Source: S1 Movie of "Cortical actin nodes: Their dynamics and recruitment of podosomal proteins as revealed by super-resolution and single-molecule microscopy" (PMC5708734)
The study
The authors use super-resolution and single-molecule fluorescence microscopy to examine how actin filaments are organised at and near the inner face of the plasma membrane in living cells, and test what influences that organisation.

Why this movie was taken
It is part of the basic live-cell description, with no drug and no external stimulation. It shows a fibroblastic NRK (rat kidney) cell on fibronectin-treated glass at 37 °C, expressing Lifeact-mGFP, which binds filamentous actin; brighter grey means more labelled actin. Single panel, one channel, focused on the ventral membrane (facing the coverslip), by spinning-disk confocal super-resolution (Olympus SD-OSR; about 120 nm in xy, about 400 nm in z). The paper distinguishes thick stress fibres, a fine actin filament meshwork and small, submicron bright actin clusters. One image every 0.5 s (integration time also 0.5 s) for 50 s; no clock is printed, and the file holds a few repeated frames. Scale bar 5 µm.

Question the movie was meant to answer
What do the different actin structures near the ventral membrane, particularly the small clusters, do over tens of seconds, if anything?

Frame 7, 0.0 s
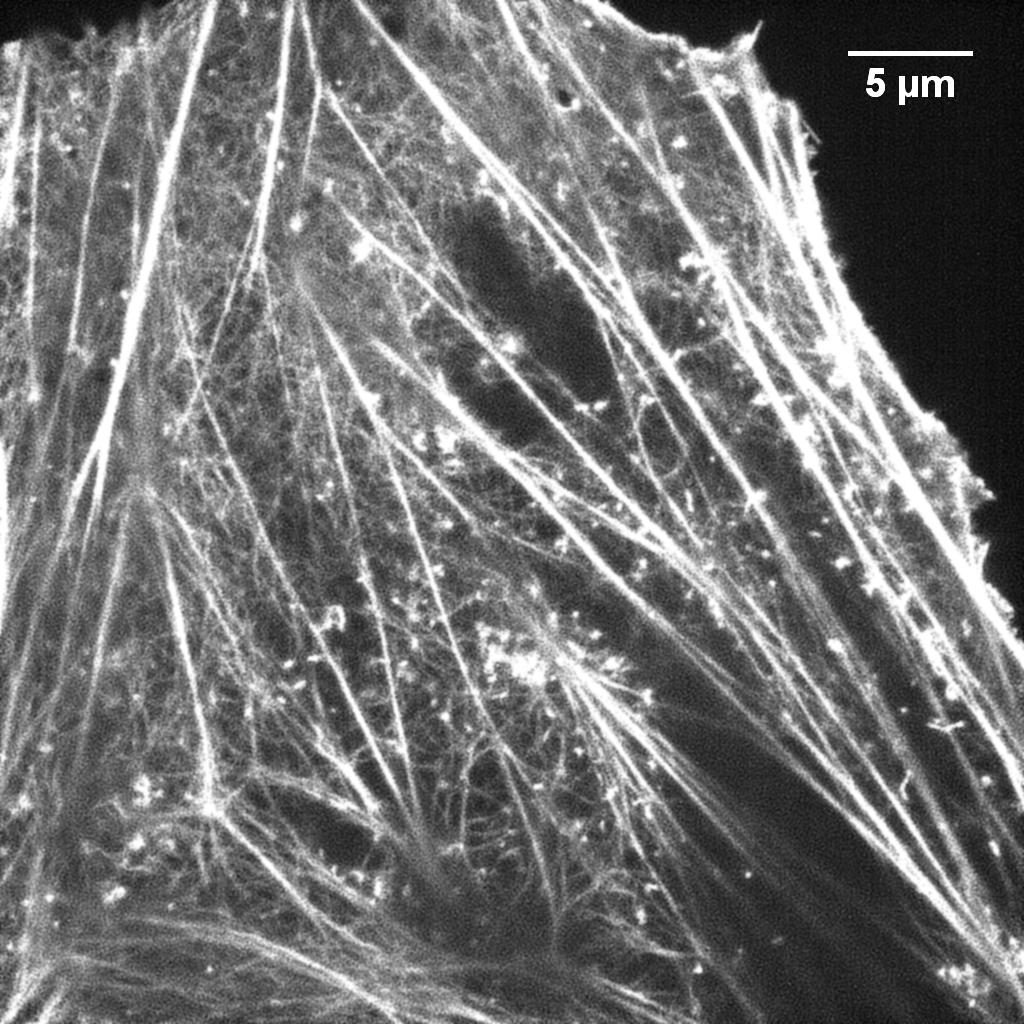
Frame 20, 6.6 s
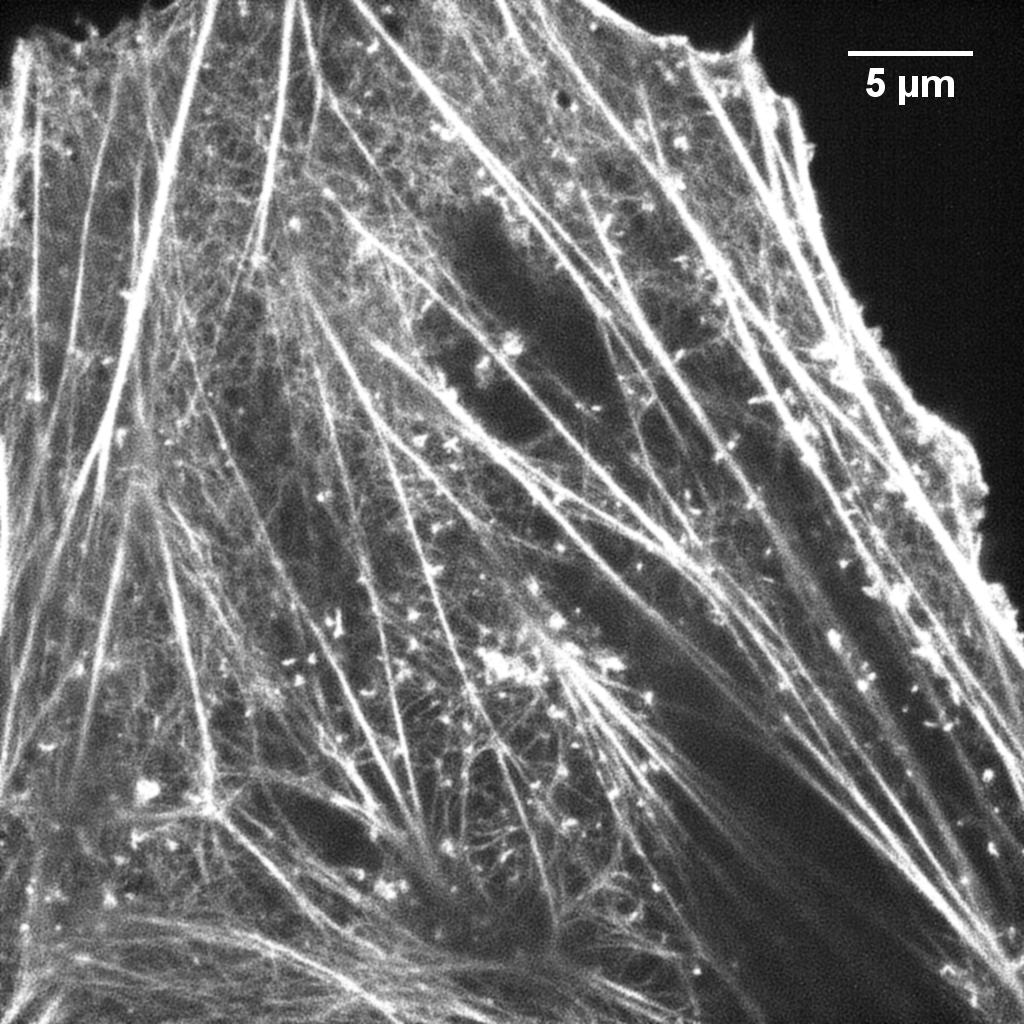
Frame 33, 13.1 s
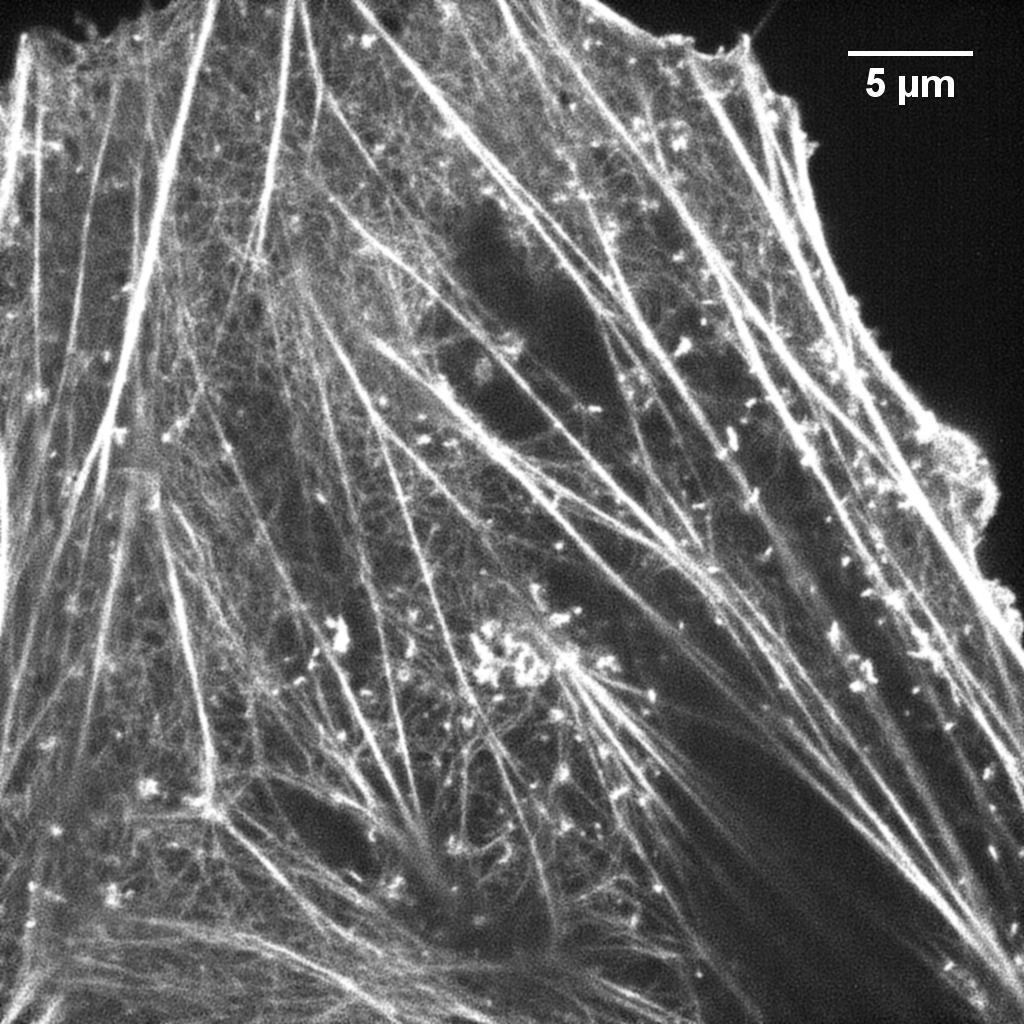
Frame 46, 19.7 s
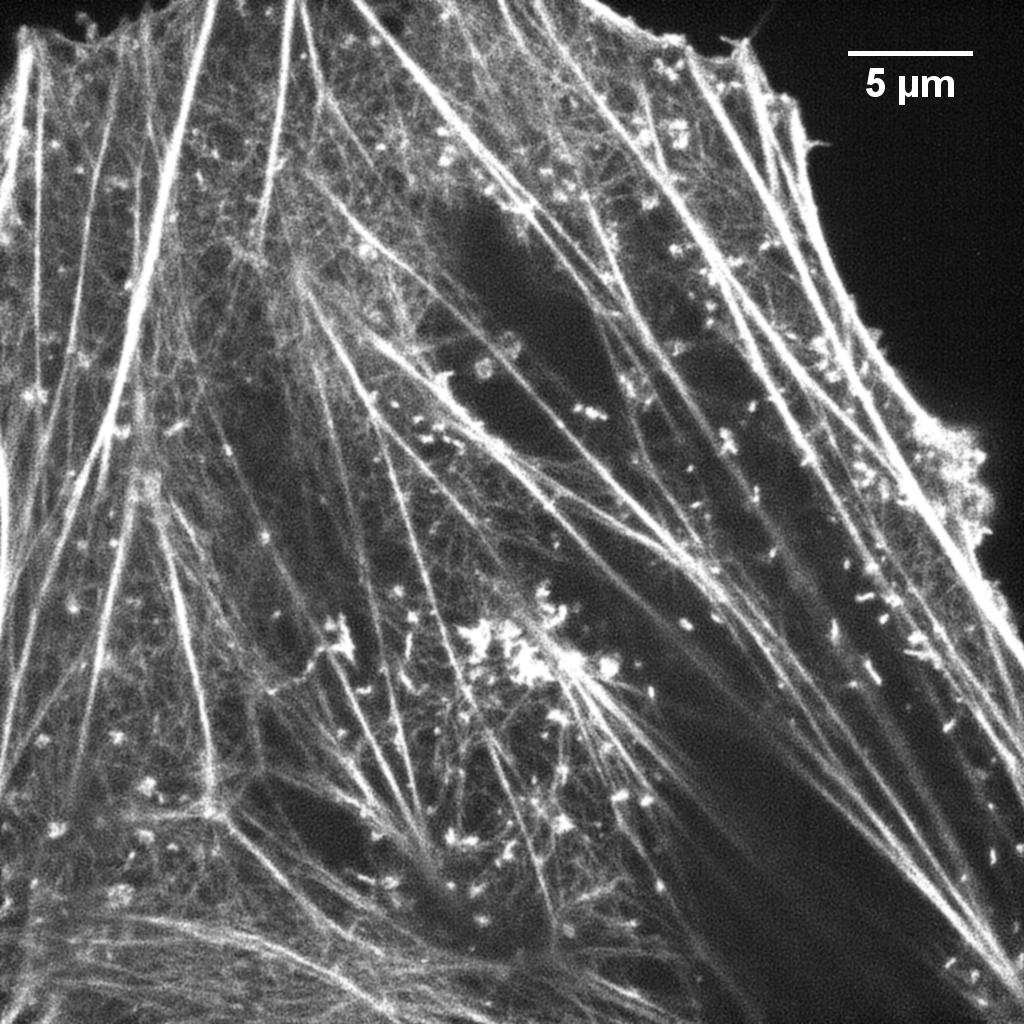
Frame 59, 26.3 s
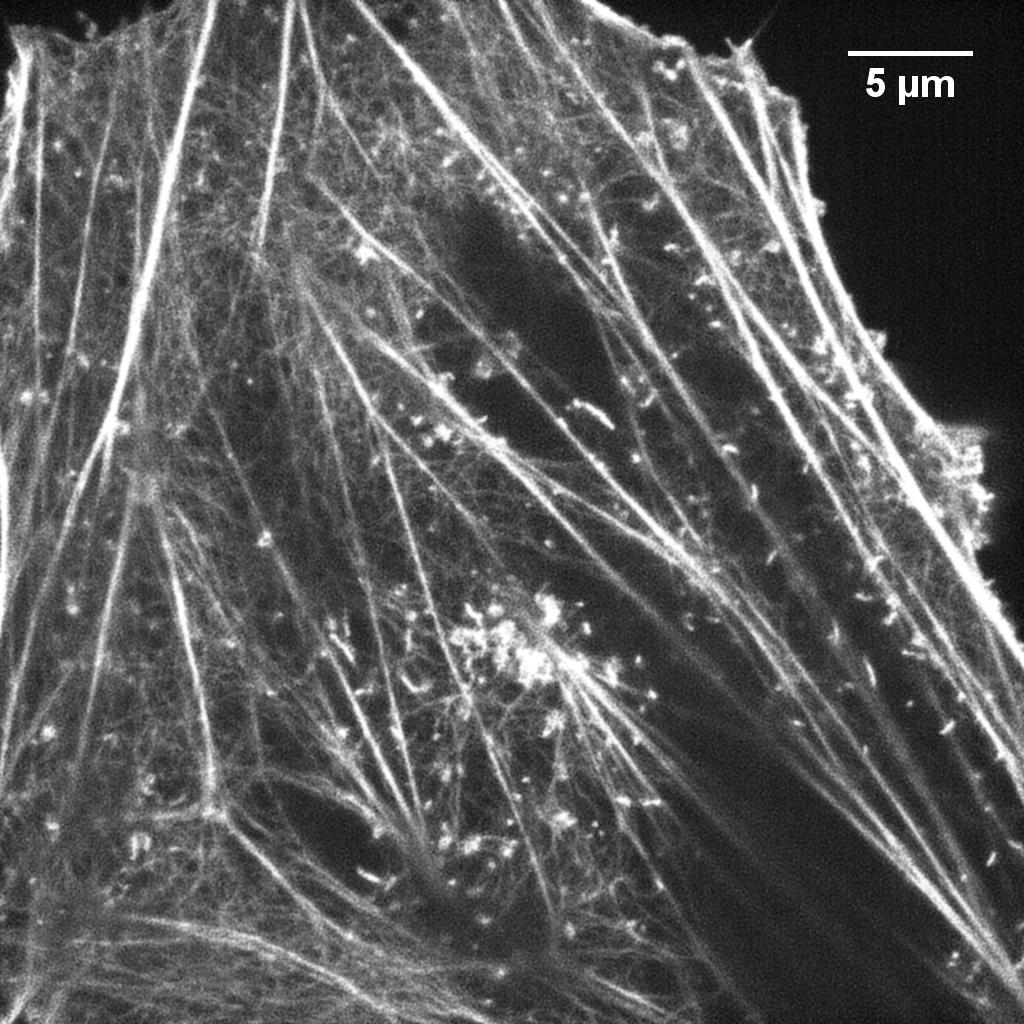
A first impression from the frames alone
A persistent actin-cluster hub alternates between open and compact states. Seen in frames: the site stays crowded throughout. Its members open into curls and small rings near 13 s, pack together near 20 s, loosen from about 26 s and are open near 29 s. They close again by about 39 s and end as a dense mass. Two openings roughly 15 s apart could be chance or a slow, excitable cycle of nucleation and disassembly. Established: Arp2/3-driven actin patches and rings can self-organise and pulse in other cells. Inference: the bundle end is a lasting nucleation platform (podosome-like, trafficking or adhesion-remodelling) whose individual members are short-lived. The background describes dispersed clusters, not a hub. Two cycles are too few to claim a rhythm.

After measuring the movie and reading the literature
A lasting actin hotspot with restless parts
In one rat kidney cell, a single spot beside a fan of stress fibres stays packed with actin clusters and brightens slightly for 50 seconds while the rest of the cell fades, as its parts curl, form small rings and fuse; a regular open-and-close cycle of the whole spot is not shown.

This is one hub in one cell. It did not recur in the single other movie long enough to test (0 of 1), and no marker or drug was applied to it. Its cause is therefore untested.

What is seen is a lasting crowd of bright actin clusters beside a fan of stress fibres. Its centre moves by no more than about half a micron in 50 s. While stress fibres fade to 0.70 and the cell mean to 0.55, the hub's raw cluster signal ends at 1.18, and 0 of 79 non-overlapping interior windows reach that; clipping every frame to remove saturation does not change this. The gain is uneven, peaking at mid-movie, dipping and recovering, and by a local-contrast measure one window, apparently its own neighbour over the bundle end, gains more. The hub is also the most restless place: its pattern correlation is lower than in all 79 windows at 5 and 10 s, though one is lower at 20 s. A stable place with fast-changing contents is supported.

The proposed alternation is not supported. Two clear rings open, at about 6-14 s and 30-38 s, 0.6 um apart. But smaller lumens overlap them at scattered places, a lumen is open in the dense final mass, and the group's radius shows no two cycles. Similar lumen counts occur in other windows. Four measures show no excess 10-20 s power, yet that test would catch only 17-21 of 60 moderate cycles. A cycle is thus not shown, rather than ruled out. Corrected sharpness did not follow the rings, although an uncorrected index drifted.

The simplest reading is that ordinary clusters elongate, curl, merge and split at an unusually crowded site. The authors describe these behaviours for individual clusters. That the site nucleates actin through Arp2/3, rather than capturing moving clusters or entering the optical slice, is inference; their CK-666 result concerns clusters in general.

The hub lies cut off at the edge of a box in Fig 2A and S1 Fig, uncommented. Large aggregates were excluded from tracking, and Fig 6 covers small clusters only. Beyond the source, the nearest papers opened, HeLa actin vortices, ventral waves and rosettes, differ in setting or motion. What is left is a new case of a known kind. Minutes-long imaging of several hubs with paxillin and N-WASP, before and after CK-666, would decide it.

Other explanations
1. Slow excitable open/compact cycle of the whole hub (first reader). For: 2 rings 0.6 um apart with a filled interval between. Against: overlapping lumens, lumen in the dense end state, no two-cycle radius; no spectral excess in 4 measures, but the test detects only about a third of cycles of moderate size. Two events cannot establish a rhythm. About 15%.

2. Focus or tilt. For: 400 nm slice and a drifting uncorrected index. Against: rings change beside sharp fibres; corrected index flat. About 5% for the rings, 10-15% as a contributor to the gain.

3. Bleaching or saturation. Against: 0 of 79 windows match the gain, raw or after clipping at 200. Under 5%.

4. Podosome rosette, adhesion turnover or trafficking site: an identity compatible with the best explanation. Podosomal proteins visit these clusters in general; no marker here. Cannot tell.

5. Slow ventral F-actin wave. Against: no travel beyond 0.5 um in 50 s, but published U2OS waves average 1.6 um/min, so only weakly excluded. About 5%.

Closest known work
Nearest: PMC5708734 (source; opened): same movie and clusters, merging, splitting and elongation. Left as new: one stationary group that persists, holds or gains actin, and reshapes fastest in the cell.

PMC5316839 (opened, passages): Arp2/3-driven actin vortices (ring-like), stars and asters at the basal surface of living HeLa cells. Same: rings of ventral actin. Differs: adhesion-stage pattern transitions, not a crowded hub by a fibre fan.

PMC3206032 (opened, passages): ventral F-actin waves in U2OS and other cells on fibronectin. Same: spontaneous ventral actin. Differs: travelling, average lifetime 6.9 min, no ring-like podosome structure.

PMC4370635 (opened, passages): cortactin/WAVE ventral rosettes in MDA-MB-231 cells. Same: ventral actin rings. Differs: ARF6 or EGF driven, expanding as waves.

PMC5765046 (not opened): podosome rosettes by de novo assembly or fission in Src-transformed fibroblasts. PMC5062568, PMC10202956 (not opened): collective dynamics of immune-cell podosome clusters, nearest precedent for a cycle; leads only.

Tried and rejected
Fixed thresholds after cell-median normalisation: rejected, hub and cell fade differently. Its sharpness index rose near 30 s; with background subtracted it was flat.
First lumen detector: rejected, missed the plain 13 s ring. The relaxed one finds it but misses the 9.6 s stage and marks fibre gaps, so 2 rings were measured by centre/rim ratio.
Single synthetic 15 s control was detected, but 60-trial runs showed poor power; the earlier firm 'no rhythm' is withdrawn. Two of 11 comparison windows gave p < 0.05 in one of two measures (0.006, 0.03), as multiple testing could give.
Comparison windows by temporal variance partly contained edge ruffles; 178 overlapping windows were replaced by 79 non-overlapping interior ones. In the larger windows of a check, which include the bundle, hub excess ends at 1.18 and the closest rival at 0.99.
One background patch was contaminated; the steady second patch was used for ratios in a check.
S2 lumen counts marked ruffles and the scale-bar label; not used.
Not possible here: markers, drug treatment of this hub, longer recording, z-stack.

